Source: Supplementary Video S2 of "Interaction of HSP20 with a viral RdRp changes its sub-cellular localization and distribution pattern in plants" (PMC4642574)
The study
The authors study the small heat shock protein HSP20 from rice (OsHSP20) and its homologue from Nicotiana benthamiana (NbHSP20), asking where the proteins sit in plant cells and how they relate to Rice stripe virus and its proteins.

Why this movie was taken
It is part of the basic description of HSP20 expressed alone, apparently without virus or viral protein. N. benthamiana leaf epidermal cells were agroinfiltrated to express HSP20 fused to eGFP at its C terminus; such cells were examined by confocal microscopy about 48 h later. Videos S1 and S2 cover OsHSP20-GFP and NbHSP20-GFP; S2 is probably NbHSP20-GFP from the order in the text, but the caption does not say. Green is the GFP fusion; the grey image appears to be transmitted light. Single panel. The red circle is an added mark that the paper does not explain. The printed clock runs from about 27 s to 2 min 3 s, with about 19 distinct images, so roughly 5 s apart. Scale bar 50 µm.

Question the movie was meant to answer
How is the HSP20-GFP signal distributed in living epidermal cells, and does that distribution stay the same or change over time?

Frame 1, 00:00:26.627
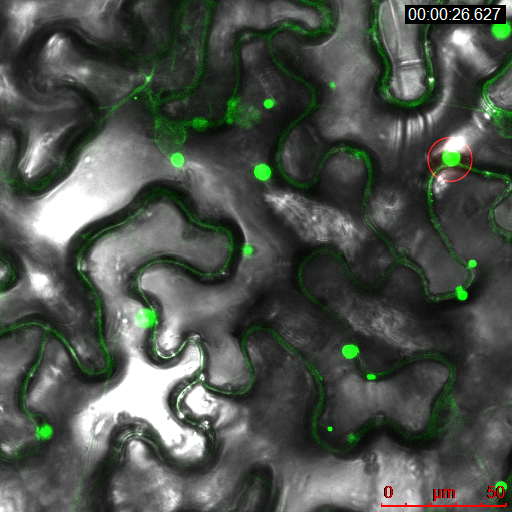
These are jigsaw-shaped pavement cells of the leaf epidermis, each largely filled by a vacuole that presses the cytoplasm into a thin layer against the wall. Thin cytoplasmic strands cross the vacuole, and in living plant cells myosin moving along actin normally drives streaming through both. Small heat shock proteins typically assemble into oligomers that hold unfolding proteins without using ATP, and some gather into larger granules under stress. Here HSP20-GFP is made without apparent virus, so the movie asks where the chaperone goes by itself and whether that arrangement is stable.

At this moment HSP20-GFP occupies two pools. A dilute pool follows the lobed cell margins and fine strands, as expected for cytosolic protein. A concentrated pool forms compact, rounded bodies from about 1–2 µm to 8 µm across, many lying against the cortical cytoplasm, including the circled one. The larger bodies approach the size of small nuclei, but several bodies seem to share one cell outline, which argues against all being nuclei. They are probably HSP20 assemblies, perhaps promoted by high expression; without a nuclear or organelle marker, their identity remains open. A single frame cannot tell whether they are anchored or travelling.

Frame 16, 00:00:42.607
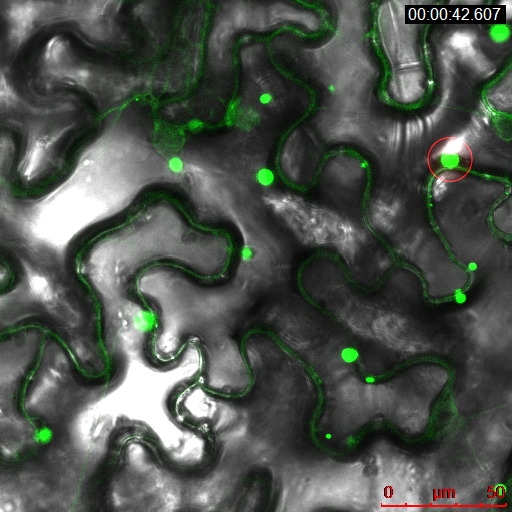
HSP20-GFP keeps its two pools over these 16 s, but they differ in mobility. Most concentrated bodies, including the circled one, shift by about 1 µm together and in the same direction, which looks like slight tissue drift and suggests they are nearly stationary in the cortical cytoplasm. A few move independently: near the upper middle, one smaller body creeps about 3 µm while its larger neighbour moves about 2 µm in roughly the opposite direction, and a small body low in the field advances about 2 µm past the drift. On a lobed margin near the centre, a loose patch of dim granules slides about 4 µm along the wall and ends as one compact body, by coalescing or by coming into focus.

These average speeds, about 0.1–0.3 µm/s, are below the 0.6–1.5 µm/s means of organelles and inert inclusion bodies in N. benthamiana epidermis, although many of those particles are also nearly immobile (PMC4591342). The bodies may be tethered, or slowly dragged by local cytoplasmic flow; myosin-driven transport is not shown. The cytoplasm itself is remodelling: in the upper left, a strand changes course and its bright junction disappears.

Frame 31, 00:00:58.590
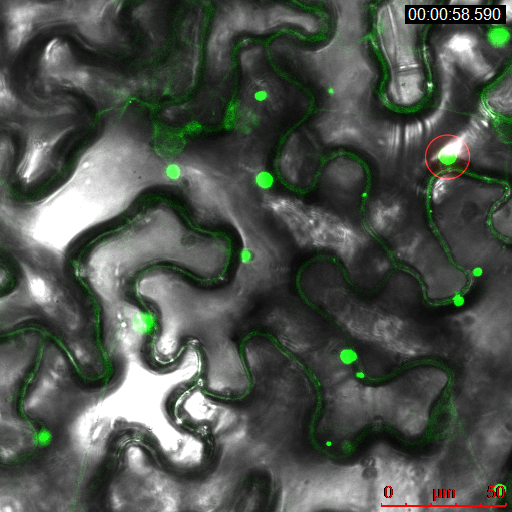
The HSP20-GFP bodies now show a wider range of mobility, with the cortical cytoplasm carrying a small one along while most large ones stay put. Near the centre, a 1–2 µm body travels about 11 µm along a lobed cell margin, advancing in one direction at each step, at roughly 0.7 µm/s. Diffusion would hardly give such a persistent path, so streaming cytoplasm, or direct attachment to actin-based motors, probably carries it. Without labelled actin or an inhibitor these cannot be separated.

Other bodies creep: low in the field, a small one moves about 4 µm toward a larger neighbour, yet they remain separate. Many large bodies shift only with the tissue, by about 1 µm, perhaps because size or tethering resists the flow. The circled body, which I called nearly stationary, now moves about 2 µm against that drift, so it is not fixed. A fine strand at lower right also changes course, consistent with ongoing cytoplasmic remodelling.

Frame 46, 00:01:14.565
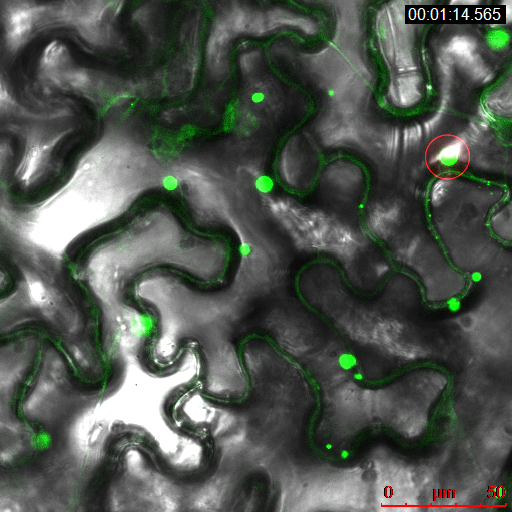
The HSP20-GFP bodies keep moving in bouts, as expected if local cytoplasmic flow or intermittent motor attachment carries them. A small body on the central lobed margin advances about 3 µm in the first 5 s, then slows almost to a halt, so fast travel is not a fixed property of that body. Size does not set mobility alone either: a 5–6 µm body beside the large lobe at left moves about 4–5 µm, fastest at the end, while another at the tip of the same lobe creeps nearly 3 µm the opposite way. This weakens my suggestion that large size itself holds bodies in place, and favours local differences in flow or tethering. The circled body shifts less than 1 µm.

On the lower margin, a diffuse patch gives way to a compact body within about 5 s. It probably moved into the focal plane; rapid assembly is not shown. At the far end of the right-hand cell, a small satellite beside a 4–5 µm body fades and is no longer resolved by 1:09, as the larger body shifts about 2–3 µm; it may have left focus or joined its neighbour. A few puncta inside that cell's outline become clearer, and a strand appears near the top. Together these suggest that the plane is slowly shifting through the thin cortical cytoplasm, though remodelling is also possible. The two-pool arrangement persists.

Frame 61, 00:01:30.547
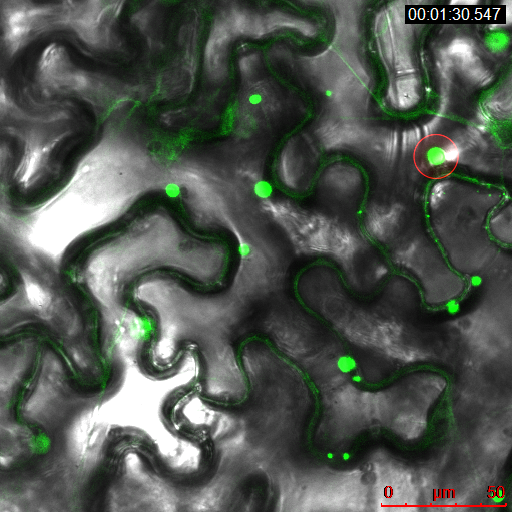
The circled HSP20-GFP body has now entered a travelling bout of its own. It moves only about 1 µm in the first 5 s, then about 2.5 µm and nearly 3 µm in the next two steps, mostly across the cell, reaching roughly 0.5–0.6 µm/s. It slides largely clear of the bright refractile spot it overlapped, while the nearby cell margin shifts by only about 1 µm, so this is not drift. At 6–7 µm across, it approaches the roughly 0.7 µm/s that the small central-margin body averaged earlier, further evidence that size alone does not limit mobility. A change from tethered to carried, or a local surge in streaming, would explain the speeding up; nuclei can also move, so motion does not identify the body.

Elsewhere, the body on top of the left lobe moves another 3 µm, while the small central-margin body barely outpaces drift. Two small bodies on the lower margin shift relative to each other but stay about 6–7 µm apart. HSP20-GFP's two pools persist, with the concentrated one rearranging rather than visibly merging or dissolving.

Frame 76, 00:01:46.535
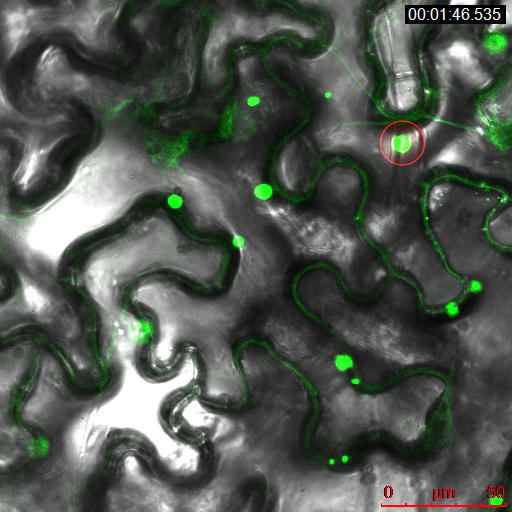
The circled HSP20-GFP body continues its travelling bout and speeds up, so whatever carries it is sustained rather than a brief nudge. Its successive moves of about 4, 5 and 6 µm in roughly one direction take it about 14 µm across the cell toward the neighbouring lobe tip. At up to about 1.2 µm/s it overtakes the fastest small body seen earlier, yet it stays round and the same size. It follows no clearly labelled margin, so it probably rides a thin cortical layer or dim strand; the strand left of the lobe tip brightens meanwhile, through cytoplasm entering it or a focus change.

The two bodies on the left lobe, after a slow first 5 s, both speed up and approach each other by about 7 µm, though still 30 µm apart. Opposing movement on one lobe argues against a single uniform stream and suggests local flows or separate actin tracks. Other large bodies only drift, and none visibly merge.

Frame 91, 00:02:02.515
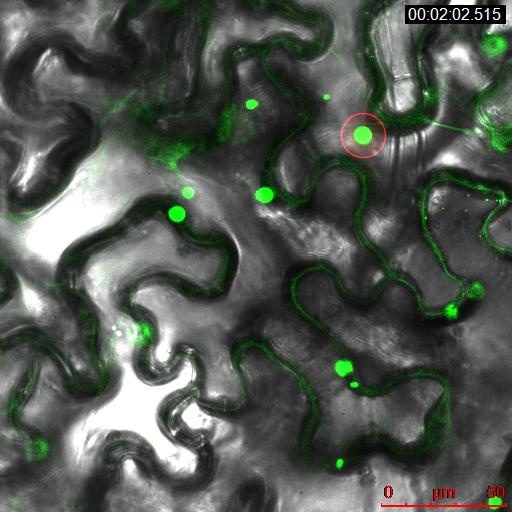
Streaming-like transport now carries one HSP20-GFP body off its cell margin. The 4–5 µm body at the left lobe tip covers about 28 µm at roughly 1.2, then 2.4, then 1.7 µm/s, the fastest here. In N. benthamiana epidermis, organelles and even inert inclusion bodies average 0.6–1.5 µm/s (PMC4591342), so this is streaming speed, and passive carriage by flowing cytosol would suffice without any motor on the body. It comes within about 10 µm of the slower body travelling the other way without merging, and ends beside a faint strand leading to a cytoplasmic patch. It probably rides cytoplasm or actin along that route; it keeps its size, and looks paler only over the brighter transmitted background. The circled body also keeps going, another 16 µm or so at about 1 µm/s, slowing at the end.

The two small bodies on the lower margin close from about 5 µm to contact by 1:57, then appear as one elongated body no larger than the two together. This is the clearest candidate for coalescence, but overlap or docking would look the same. One body at the far end of the right-hand cell spreads and dims without travelling far, as expected if it is leaving focus. HSP20's two pools therefore persist, while its concentrated bodies remain dynamic in position.

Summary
HSP20-GFP sits in two pools in these vacuolated pavement cells: a dilute cytosol-like pool along lobed margins and strands, and compact bodies of about 1–8 µm that are probably chaperone assemblies. Both pools last throughout, while the bodies move in bouts. From 0:27 to 0:43 most only drift with the tissue or creep, while a loose granular patch on the central margin becomes one compact body. By 0:59 that body has travelled about 11 µm further, then it nearly stops by 1:15. The circled body barely moves until about 1:20, then covers some 35 µm by 2:03, reaching about 1.2 µm/s. A body beside the left lobe works its way nearly 20 µm over the whole movie. Between 1:47 and 2:03 another body crosses about 28 µm, peaking near 2.4 µm/s, and passes it going the opposite way. Such persistent, stop-and-go travel fits known actomyosin-driven streaming. In the same species, inert protein inclusion bodies ride the cytosol at about 1 µm/s (PMC4591342), so a motor on the body is not required; neither cause was tested here. Strands also remodel or shift in focus. Two small bodies on the lower margin reach contact by 1:57, but fusion is not established.

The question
HSP20-GFP is distributed as cytosol-like signal plus discrete rounded bodies. That pattern stays the same for about 95 s, while the positions of individual bodies change. The movie answers this partly. It is clear on the two pools (0:27 and 2:03 compared) and on mobility (circled body, 1:15 to 2:03; lobe-tip body, 1:47 to 2:03). It cannot say whether the bodies are aggregates, organelle-associated or, for some, nuclei, or whether protein exchanges between pools; many bodies are saturated. The focal plane appears to shift slowly, so bodies that dim or appear may be leaving or entering focus, and assembly and loss are not shown. The companion Video S1 shows the same two pools and also a marked body that travels and then parks, so mobility is not peculiar to this field. Cytoplasmic granules of OsHSP20 are also reported by later work from the same line of study (PMC6987133). With no free-GFP or expression-level control, the bodies could reflect overexpression.

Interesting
First, mobility switches on and off, is not set by size alone, and runs in opposite directions near one lobe. In Video S1 the marked body, if it is one body throughout, covers over 30 µm in about 5 s and then stays put for about half a minute. This suggests local flows or reversible attachment to tracks. I am confident of the motion, not of its cause. Labelled actin, latrunculin B and a myosin-tail inhibitor would test it, with an organelle marker to report bulk flow.

Second, close bodies rarely merge visibly. A large and a small body low in the field remain about 7–9 µm apart from 0:59 onward, while the lower-margin pair becomes one elongated object by 2:03 and a satellite at the end of the right-hand cell is lost from view by 1:09. Bodies might be gel-like, or seldom touch. Confidence is low; fast z-stacks would distinguish fusion from overlap, and photobleaching would test fluidity.

Third, one cell at right shows puncta near or below 1 µm. They lie mainly along its margin at first; others appear inside its outline from about 1:00 and are clearer by 1:47 and 2:03. Gradual entry into focus as the plane reaches the cortical cytoplasm is the simplest reading; they could also be early assemblies or a different compartment. Confidence is low to moderate; longer z-stack imaging with organelle markers and graded expression could tell.

